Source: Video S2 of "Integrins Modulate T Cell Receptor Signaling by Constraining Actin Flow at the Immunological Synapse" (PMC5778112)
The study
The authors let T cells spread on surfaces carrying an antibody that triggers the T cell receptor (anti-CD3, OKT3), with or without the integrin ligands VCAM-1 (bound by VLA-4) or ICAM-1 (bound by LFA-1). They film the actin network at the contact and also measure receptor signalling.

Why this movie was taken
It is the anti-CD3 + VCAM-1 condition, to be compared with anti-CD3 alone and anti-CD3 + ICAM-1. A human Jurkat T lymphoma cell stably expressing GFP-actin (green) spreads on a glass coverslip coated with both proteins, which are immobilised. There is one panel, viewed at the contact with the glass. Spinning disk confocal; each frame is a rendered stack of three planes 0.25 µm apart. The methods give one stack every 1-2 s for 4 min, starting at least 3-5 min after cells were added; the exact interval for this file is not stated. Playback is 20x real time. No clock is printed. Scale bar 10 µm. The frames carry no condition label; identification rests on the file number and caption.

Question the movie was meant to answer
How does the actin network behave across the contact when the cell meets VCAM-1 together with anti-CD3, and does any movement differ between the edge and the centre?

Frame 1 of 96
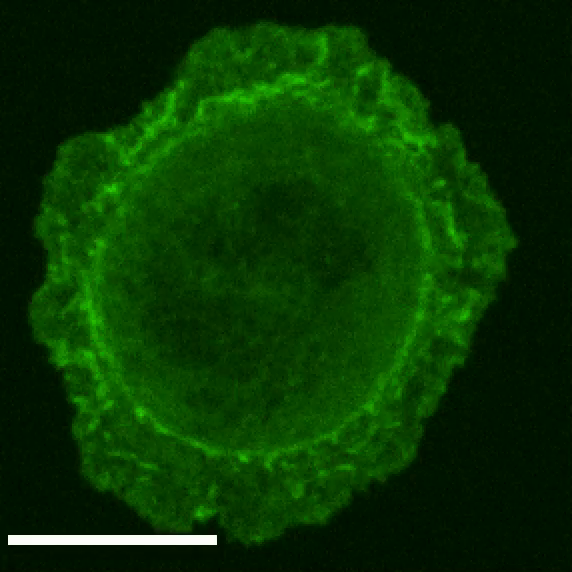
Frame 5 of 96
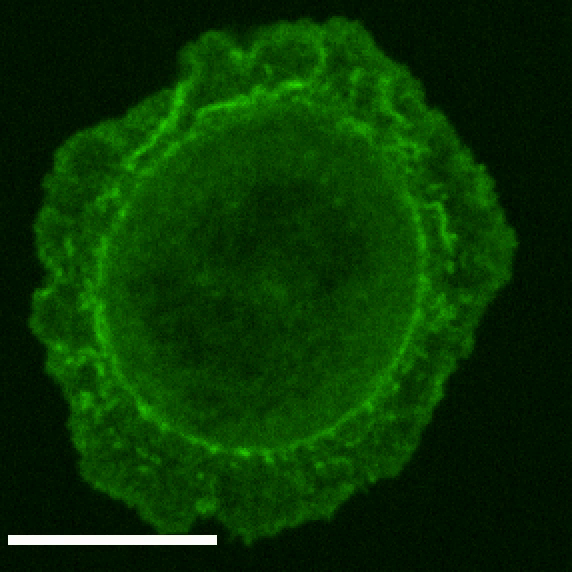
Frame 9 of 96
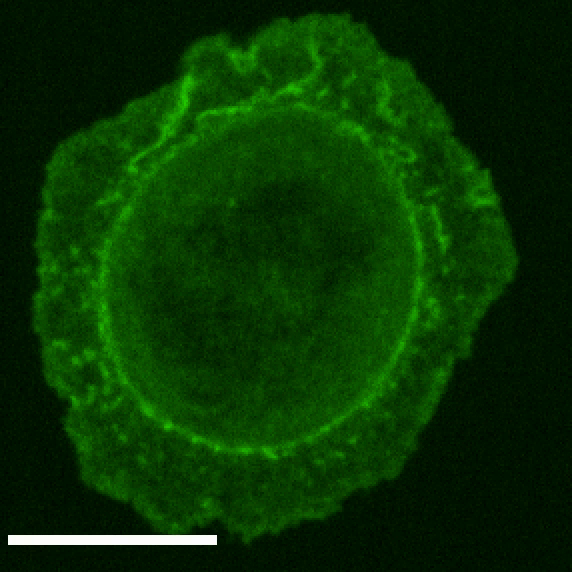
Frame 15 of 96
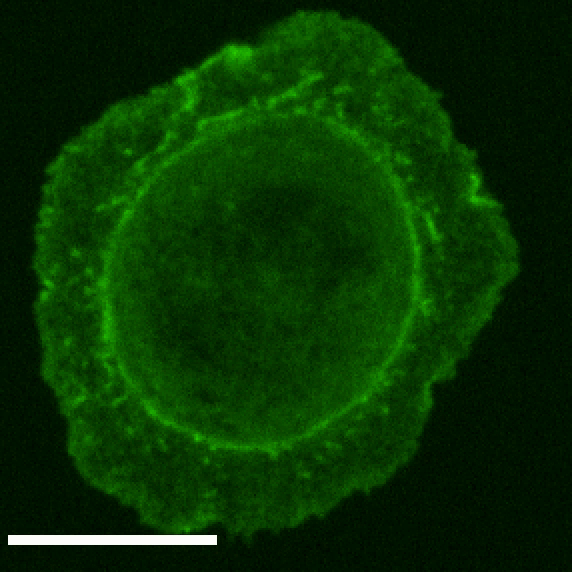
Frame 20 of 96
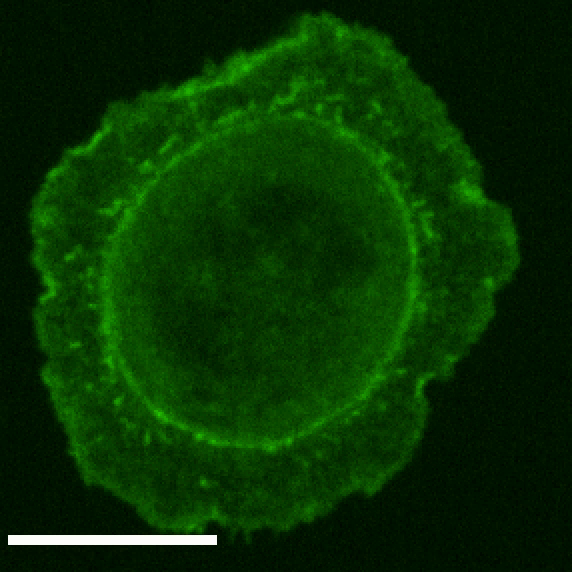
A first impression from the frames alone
Inward flow falls about threefold without edge advance, so rim assembly must slow too. The notes measure flow behind the edge falling to about a third of its opening value, while contact area changes by only 1-2%. At the margin, assembly is roughly inward flow plus edge advance. If VLA-4 simply gripped the flow and assembly stayed the same, the edge should advance, and it does not. By inference, polymerisation falls along with flow. Possible causes are adhesion-dependent feedback onto Arp2/3 activity, membrane tension at a spreading limit that stalls both, fading receptor signal, or light damage. The notes discuss a brake on flow but not this balance at the edge.

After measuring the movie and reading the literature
Actin flow halves while cell edge stays put
In one of three filmed T cells on VCAM-1, the inward stream of actin slowed two- to threefold while the cell edge stayed in place, so net growth of the actin sheet at that edge must have slowed too; the cause is untested.

A T cell spreading on antibody builds actin at its margin and draws it inward. At the margin, the speed of network growth equals inward flow plus edge advance. If an integrin brake only slowed the flow, the edge should move out. The first reader said that in this cell flow falls threefold, the edge does not advance, and so growth must also fall.

The limit comes first: this happens in one of the three VCAM-1 Jurkat films measured. In the empty-vector cell flow rises as the edge retracts, keeping the sum roughly constant; in the vinculin-depleted cell flow also rises. It is not shown to be a property of VCAM-1.

In this cell the slowing is real. Correlating texture in seventeen sectors, flow just behind the edge falls steadily from 1.52 to 0.69 pixels per frame, and from 1.48 to 0.52 further in. The rim ratio is 2.17, with sector bootstrap limits 1.89-2.48, so 'threefold' suits only the inner bands. All 17 sectors slow. The edge gains 2.6 pixels, whereas constant growth would have moved it about 45. The sum of flow and edge speed falls 2.20-fold. Early frames degraded to late contrast still read fast, imposed shifts are recovered, and discarding brightness changes nothing. Edge sharpness holds.

Thus the kinematic half of the interpretation holds for this cell: net in-plane extension at the rim slows. Actin becomes slightly denser at the rim relative to the cell, not enough to cancel the fall. The cause is untested. Load on a stalled edge is my preferred reading, at about 40%, because the fall spans the lamellipodium as early ruffling and ring contraction end. Against it, sectors show almost no trade of flow for edge speed. Ring contraction alone is too small and stops too soon. Signalling and mechanical causes cannot be separated without markers. Two anti-CD3-alone cells bleach more yet slow only 1.4-1.5-fold at the rim, which weakens light damage without excluding it.

The paper pools speeds by radius and condition and already proposes that integrins also lower polymerisation by a clutch-independent route. Adhesion slowing flow within seconds is known in other cells, and load feedback on branched actin has been reported in fibroblasts. What is left as new is the time course and edge balance in one cell. The frame interval is not stated, so absolute speeds are provisional. A fair test would measure flow plus edge speed by sector in many VCAM-1 cells at low light, with Arp2/3 and tension readouts.

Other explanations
1. Signal-driven fall in polymerisation (VLA-4 pathway or waning TCR signal), flow falling as a consequence; about 25%. For: the authors propose a clutch-independent pathway controlling polymerisation. Untested: no signal readout in this cell. 
2. Loss of inward pull as the contractile ring stops (about 0.4 px/frame early, nil after about frame 45); about 17% as main cause. It could supply part of the roughly 0.85 px/frame drop. Against: flow keeps falling after frame 48 while the ring is still, and the absolute fall is larger near the edge (0.85) than at depth 94 (0.33). 
3. Photodamage; about 15%. For: monotonic decline with bleaching (cell mean 58 to 40), and both anti-CD3-alone films also slow somewhat. Against: S1, S8 and S11 bleach more, yet S1 and S8 slow only 1.4-1.5-fold and S11 speeds up. Light dose unknown. 
4. Tracking artefact, focus or ruffles; about 3%. Contradicted by; the inner ring blurs late (contrast 23.6 to 12.8) but edge width does not change. 
5. Interval change during the film: a shortening interval would mimic slowing; no clock, so not excluded, but unlikely.

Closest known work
Nearest opened: PMC5778112 (source; passages, Methods and figures): same cell type and condition; integrins slow flow and reduced polymerisation is proposed. Left as new: only the decline within one film and the flow-plus-edge balance. 
PMC2535565 (opened in passages): in spreading cells, nascent adhesions slow flow locally within seconds; there the edge goes on advancing. 
PMC13015326 (opened in passages, preprint): dense fibronectin slows flow and concentrates Arp2/3-branched actin at the edge relative to poly-lysine, explained by clutching and membrane tension; fibroblasts, compared between substrates, Arp2/3 labelled. 
PMC4956410 (opened in passages): T cells on anti-CD3 reach constant size in 3-7 min; calcium removal slows flow by 44% (lymphoblasts); matched perfusion left Jurkat velocity unchanged, against a general decline. 
PMC8553091: search listing only, clutch model. Nguyen et al., cited in the source for VLA-4 slowing, was not found in the search.

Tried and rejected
Contrast or noise bias (sign-only, normalised, degraded-early, synthetic-shift): rejected. Ruffles driving early speed: normalised and sign-only images give the same fall. Focus loss at the edge: width unchanged. Duplicated frames: none. Sector trade-off between edge speed and flow: r = -0.16, slope -0.14, n = 136, so no clear constant-assembly trade-off in this film. Generic slowing with time or bleaching: weakened, not excluded. Could not be run: low-light films, Arp2/3, adhesion or tension markers, more VCAM-1 cells (movie limit reached).

